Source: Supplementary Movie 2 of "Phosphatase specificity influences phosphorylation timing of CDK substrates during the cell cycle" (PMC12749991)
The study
The authors work with fission yeast (Schizosaccharomyces pombe) and ask which phosphorylation sites made by the cell-cycle kinase CDK are removed by each of four phosphatases (PP2A-B55, PP2A-B56, PP1 and CDC14). To remove a phosphatase quickly, they tag it with an auxin-inducible degron, so that adding the plant hormone auxin causes it to be destroyed.

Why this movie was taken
It is the control for a companion movie in which both catalytic subunits of PP1 are degraded. Here the control strain also receives auxin; its exact genotype is not given with the movie. Single-panel bright-field time-lapse with no fluorescent marker; cells were plated on a thin agarose pad and imaged with a 100x objective. The printed clock runs from 0 to 390 min over 40 frames, about 10 min apart; whether 0 min is the moment of auxin addition is not stated. Scale bar 5 µm.

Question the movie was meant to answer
In control cells treated with auxin, what happens to cell length and to cell division over several hours, for comparison with cells lacking PP1?

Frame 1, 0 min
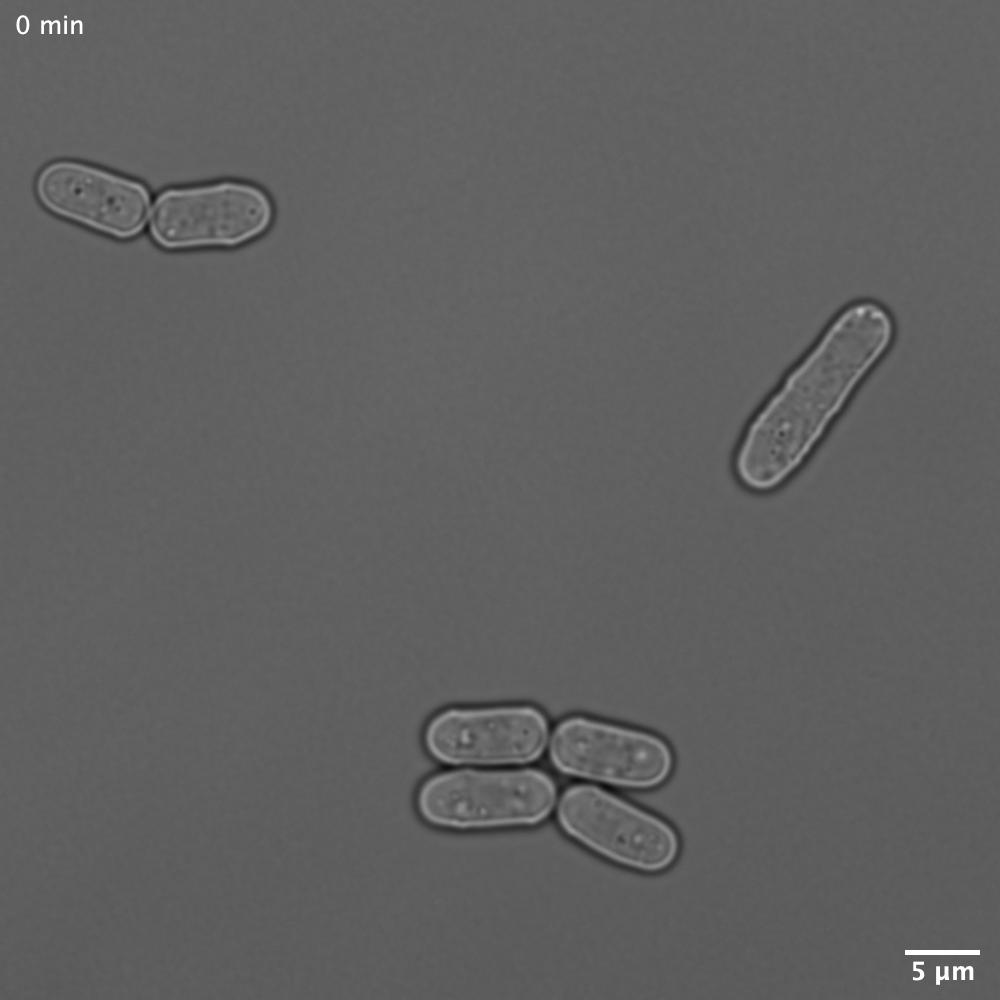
Fission yeast are walled rods that grow only at their tips and hold a nearly constant width, so length serves as a readout of cell-cycle progress. In other work, a newborn of about 7-8 µm extends first from its old end, then from both, until CDK activity drives mitosis at roughly 14 µm. Length then holds while an actomyosin ring and septum cut the cell in the middle, and digestion of the septum frees two daughters. Leaving mitosis requires phosphatases, PP1 among them, to strip phosphates from CDK targets. This control tests whether auxin itself disturbs that cycle; if it does not, defects in the companion movie can be assigned to PP1 loss.

The seven cells here appear to be at different cycle stages. Six are about 8-9 µm long, close to birth size, and lie as three end-to-end pairs still touching at narrow junctions, so they are probably sisters from recent divisions. The two adjacent pairs may descend from one grandmother. The solitary cell is about 14 µm, near division length, but shows no clear septum, so it is probably in late G2 or mitosis; without a nuclear marker, bright field cannot say which. All have smooth rounded ends and intact, granular cytoplasm, with no sign of lysis.

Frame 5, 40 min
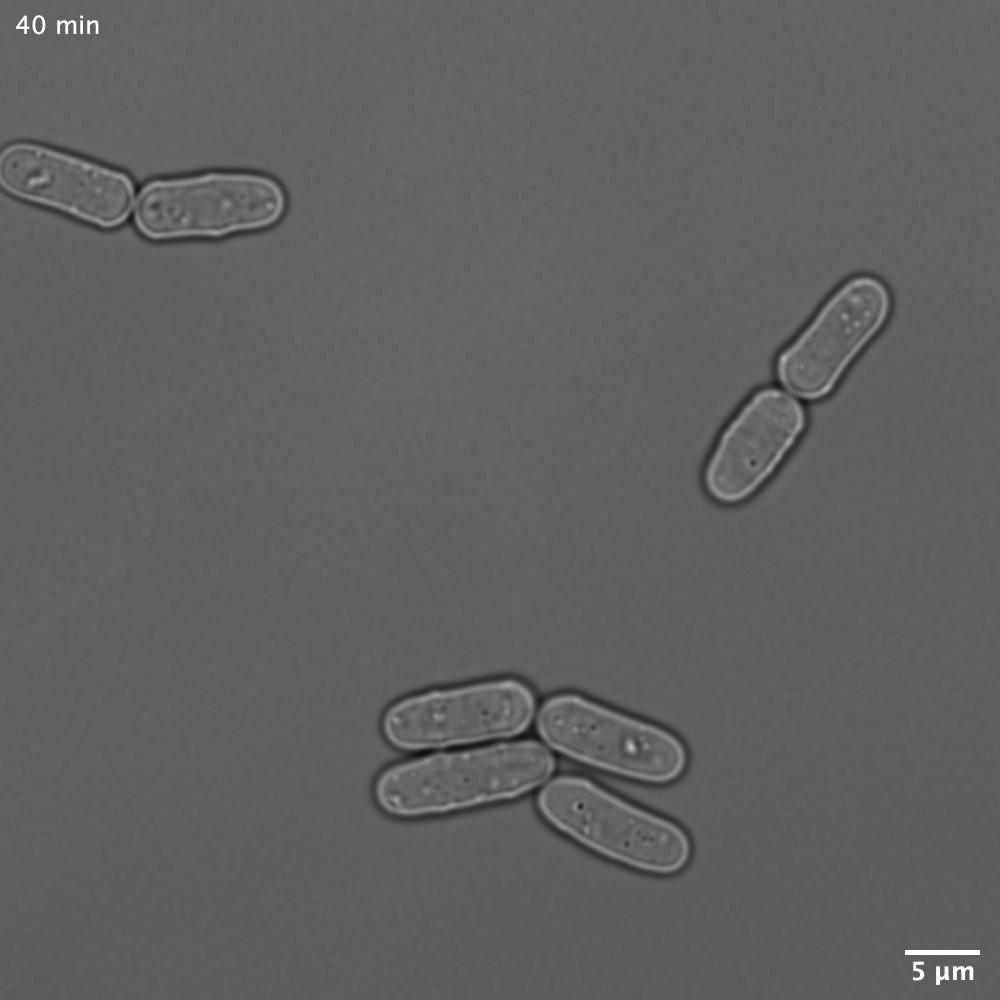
The solitary long cell has completed cytokinesis, so seven cells have become eight. A septum crosses its middle by 10 min, stands as a sharp complete partition at 20 min, and has split by 30 min into two daughters of about 8-9 µm. Glucanases probably digest the primary septum, and turgor then bulges the flat new ends into domes. Because a septum appeared within 10 min, the cell was more likely in late mitosis or early cytokinesis at 0 min than in late G2.

The six shorter cells are in interphase growth, each gaining roughly 1.5-3 µm in 40 min at nearly constant width, with the longest now about 12 µm. Small wall ridges, probably scars of earlier divisions, show where the new wall goes. In the outlying pair, one cell keeps its ridge about 5.5 µm from its sister while its free tip moves from about 2.5 to 4.3 µm beyond the ridge, so it grows mainly at its old end. The longest cell gains roughly 1-1.5 µm on each side of its ridge, so both of its ends are probably already active. Growth also tilts the neighbouring pairs as they push against one another. So far, with auxin, tip growth, septation and separation all proceed without visible delay.

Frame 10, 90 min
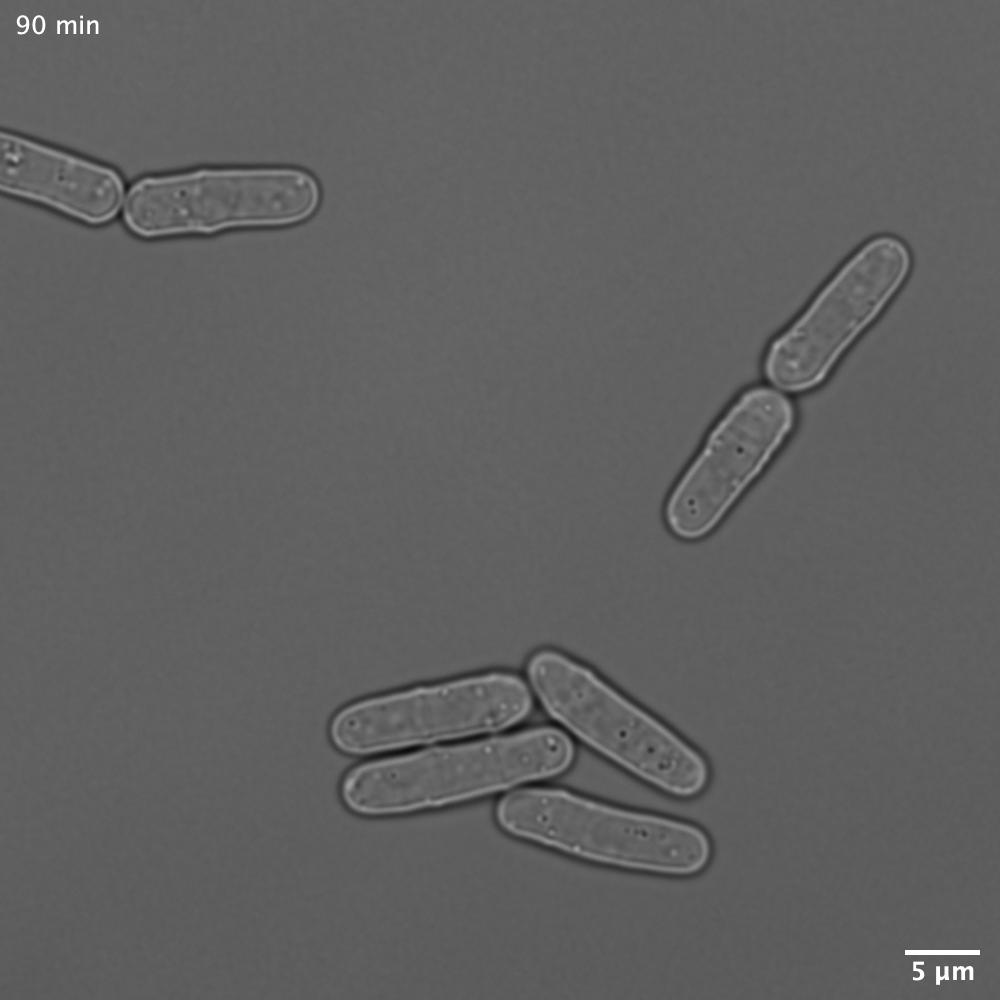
All eight cells stay in tip growth and none septates, although the longest now lie in or just beyond the expected division range. The visible cells add about 3-4 µm in 50 min at nearly constant width. In the lower group, three reach about 14-16 µm and are probably in late G2 or mitosis. The recent daughters are about 11.5-12.5 µm, and one cell of the remaining pair is partly out of view.

The wall ridges continue to separate one-ended from two-ended growth. In the fully visible cell of the partly hidden pair and in the longer recent daughter, the ridge-to-sister distance hardly changes while the free tip advances, indicating mainly old-end growth. The longest cell extends on both sides of its ridge, by about 1.4 µm toward one tip and 2.3 µm toward the other, so its new end is active as well. Its advancing tip probably helps pivot the neighbouring cells apart. Auxin thus permits normal polarised growth; timely division remains to be seen.

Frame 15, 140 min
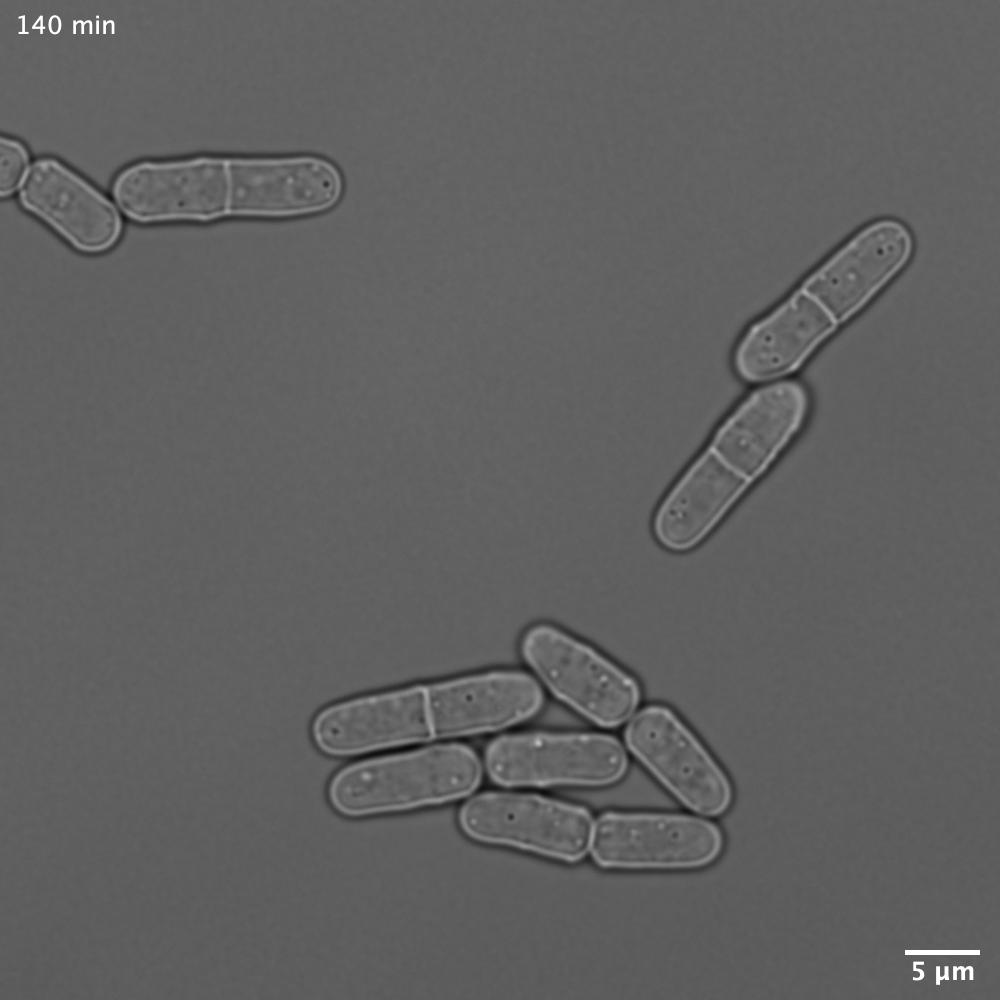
All eight cells septate within this 50 min, which answers the question left open at 90 min: with auxin present they still divide near their usual size. Four have separated, leaving twelve cell bodies, and the other four carry complete-looking midcell septa. The longest cell septates first, faintly at 100 min, and of the two sisters born around 30 min the longer leads by about 10 min, as expected if size controls mitotic entry. The visible cells septate at about 14-16 µm.

In the cells that separate, a faint septum becomes a sharp wall and splits within about 20 min, much like the first division. Length barely changes during septation, probably because actin and wall synthesis shift from the tips to midcell. The earliest daughters then resume elongating, from about 9 to 9.5-10 µm. The solitary cell's line needs about 110-120 min from one septum to the next. Nuclear exit from mitosis is not visible, but this regular cytokinesis suggests CDK targets are dephosphorylated on time.

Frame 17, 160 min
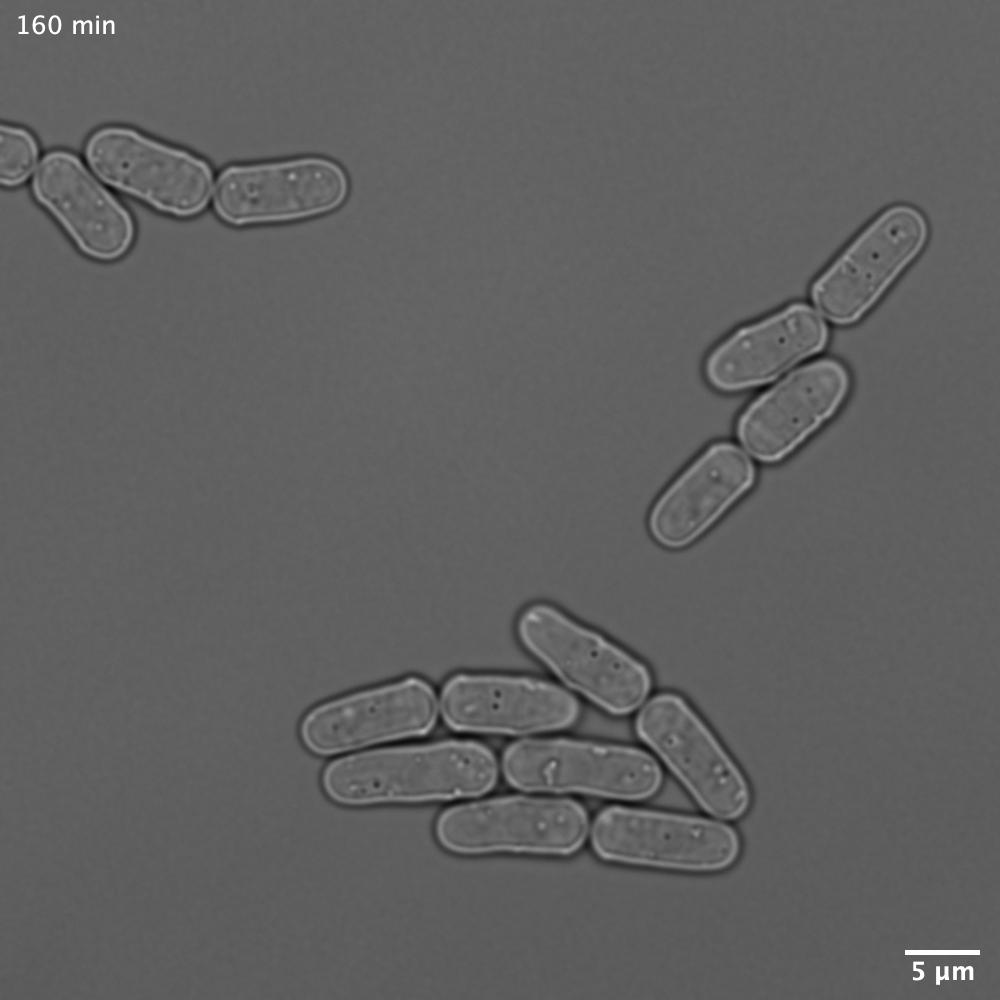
The four remaining septated cells finish separation, bringing every one of the eight mothers through division to give sixteen cell bodies, one still partly outside the field. The two sisters born around 30 min have both split by 150 min, about 120 min after their own birth, while the other two septated cells split by 160 min. The new daughters are about 8.5-9 µm long, close to birth size.

Separation is abrupt: between frames, daughters swing at the junction, and one pair bends enough to slip alongside its cousins. Turgor probably drives this once glucanases weaken the septum edge, since uneven rupture of the surrounding wall would leave a temporary hinge.

The earlier daughters, already free at 140 min, are in interphase tip growth, adding roughly 1 µm in 20 min to reach about 10-11.5 µm, with width nearly unchanged and no new septa. With auxin, the control thus completes cytokinesis and promptly resumes polarised growth.

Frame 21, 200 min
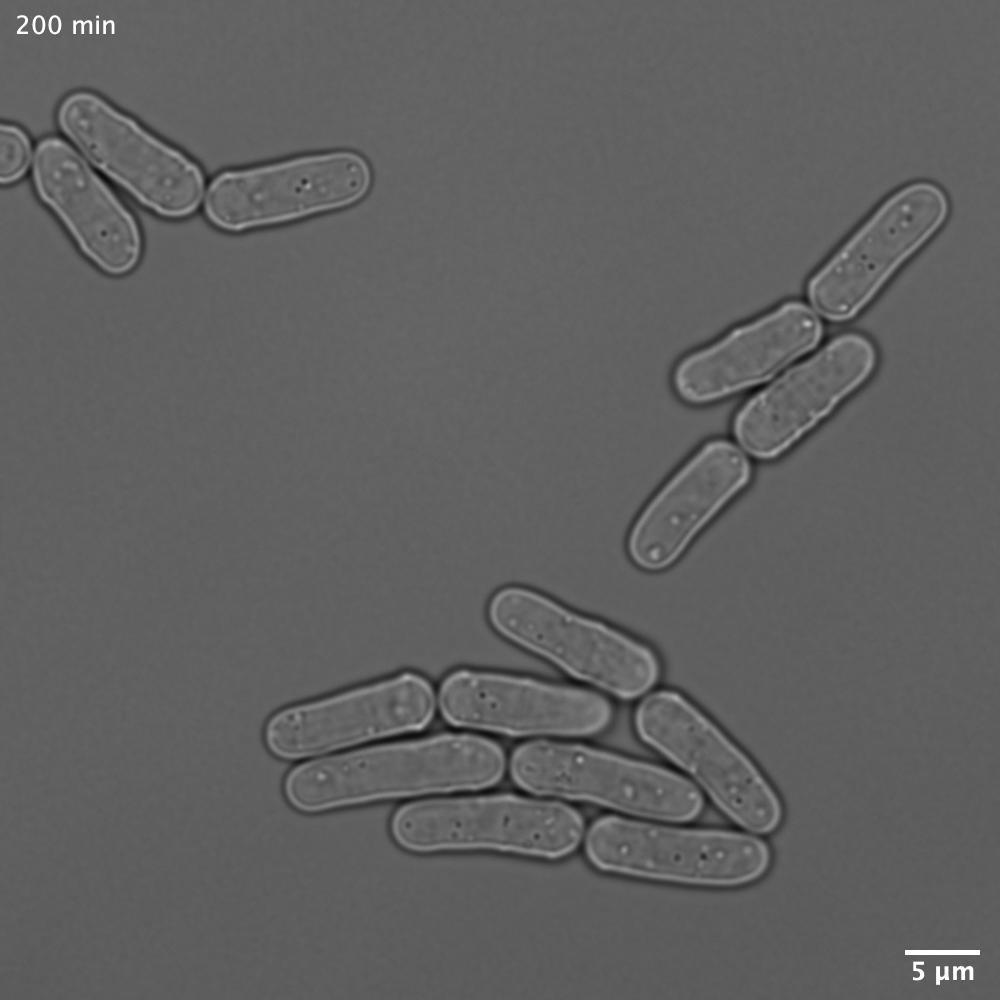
The control cells are in the growth phase of a second cycle: all sixteen remain intact and the fifteen largely visible ones elongate by about 2-3 µm in 40 min, at nearly constant width and without a persistent septum. The latest-born daughters have gone from about 8.5-9 to 10-11.5 µm, while most earlier ones reach about 12-13 µm.

In the left end-to-end pair of the lower group, wall ridges near the sister junction stay close to it as the free tips advance, so growth there is mainly at old ends. Polarised actin cables probably keep delivering wall synthases to those tips, while turgor stretches the new wall. Extension makes crowded cells slide and tilt.

The longest cell grows from about 11.5 to 14.5 µm and its sister from 10.6 to 13 µm, so their size difference persists. The longest has entered the division range and, if size sets mitotic entry, should septate first. Repeated growth argues against a delayed toxic effect of auxin so far.

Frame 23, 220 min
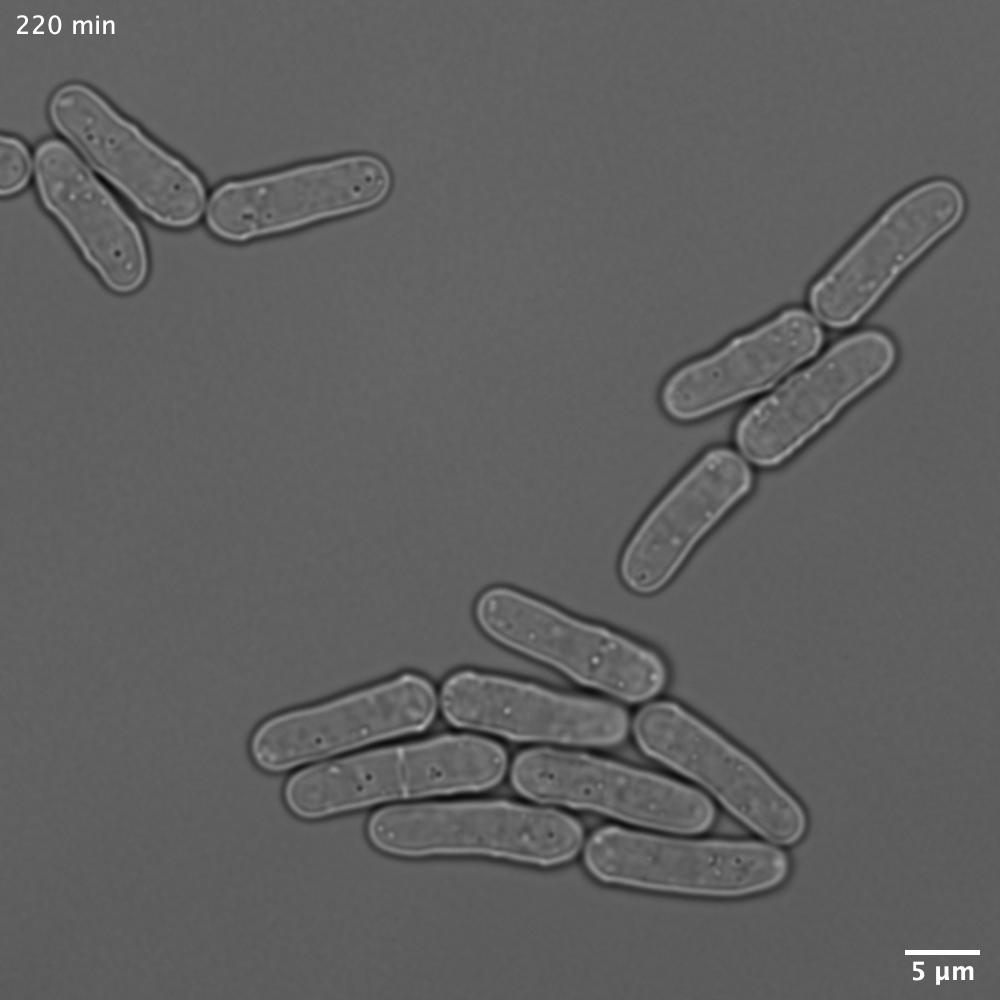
The longest cell has stopped elongating and begun cytokinesis, as predicted from its size lead. It stays at about 14.5-15 µm throughout the interval. At 210 min it has no clear septum, but by 220 min a thin wall crosses its middle. This plateau fits the mitotic shutdown of tip growth, with actin and wall synthases probably redirected from the tips to a contractile ring at midcell. The septum therefore implies that the cell is progressing through mitotic exit, although its nuclei cannot be seen.

The other visible cells remain unseptated, and most gain about 1-1.5 µm in 20 min, reaching roughly 11.5-14 µm. The longest cell's sister gains only about 0.8 µm to reach 14 µm, so it may be nearing or entering mitosis. Division thus starts again near the previous cycle's size, arguing that prolonged auxin exposure has not upset the link between growth and mitotic entry.

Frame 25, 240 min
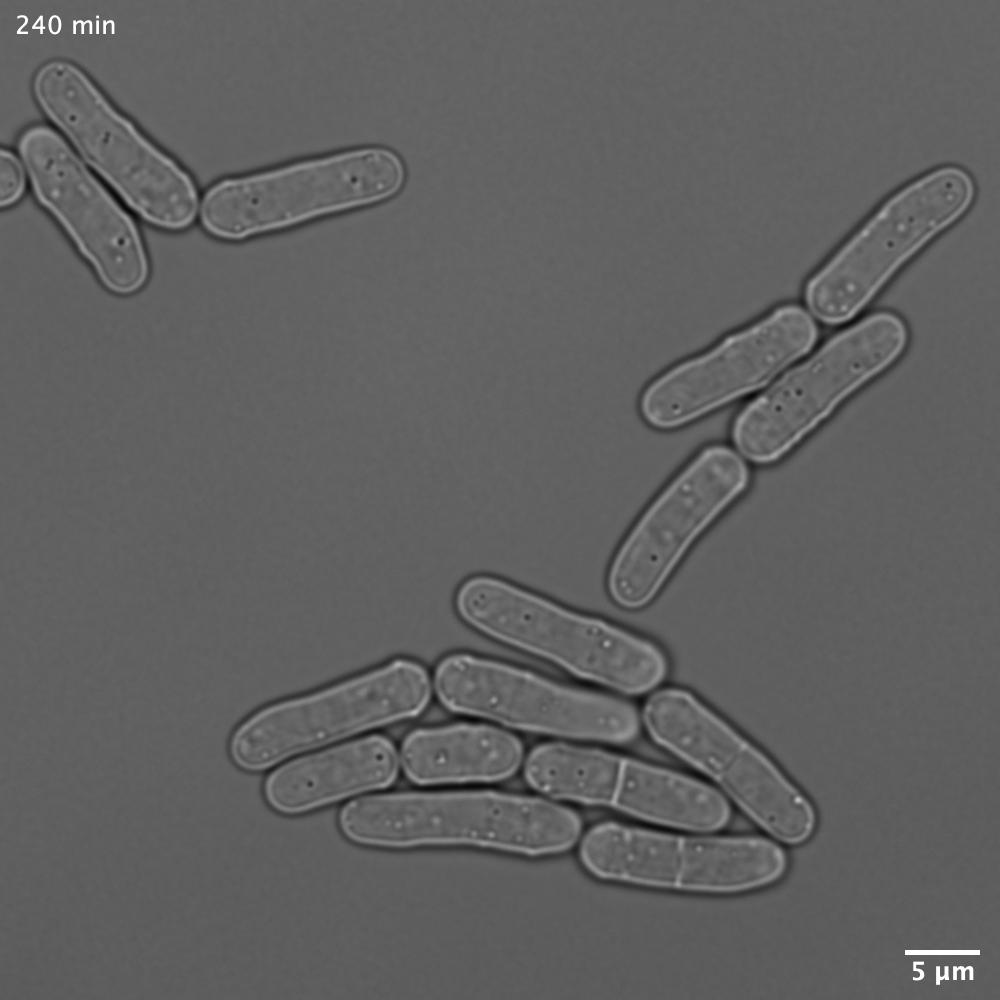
The second division wave is spreading through the lower group: the longest cell completes cytokinesis and three neighbours septate. Its sharp partition at 230 min has split by 240 min into daughters of about 8-9 µm, again within 20 min of the first septum, giving seventeen cell bodies. Its sister, which I suspected was nearing mitosis, has a septum by 230 min, having held near 14 µm. Two more cells of about 13.5-14.5 µm show thin new septa at 240 min.

One exception weakens my strict size ordering. The lowest cell keeps elongating, from about 14 to 16 µm, without a septum, while its shorter sister septates after hardly growing. In other fission yeast work, surface area rather than length sets mitotic entry [PMC3956294]. That does not rescue the order here, because the two sisters are equally wide (about 3.5 µm), so the later divider is also larger in surface. Their CDK activation probably differs in timing for reasons the movie does not show.

The unseptated cells outside this late phase are still elongating at full speed, by about 1.3-1.7 µm in 20 min where they can be measured. With auxin, tip growth and septation remain normal in this second cycle.

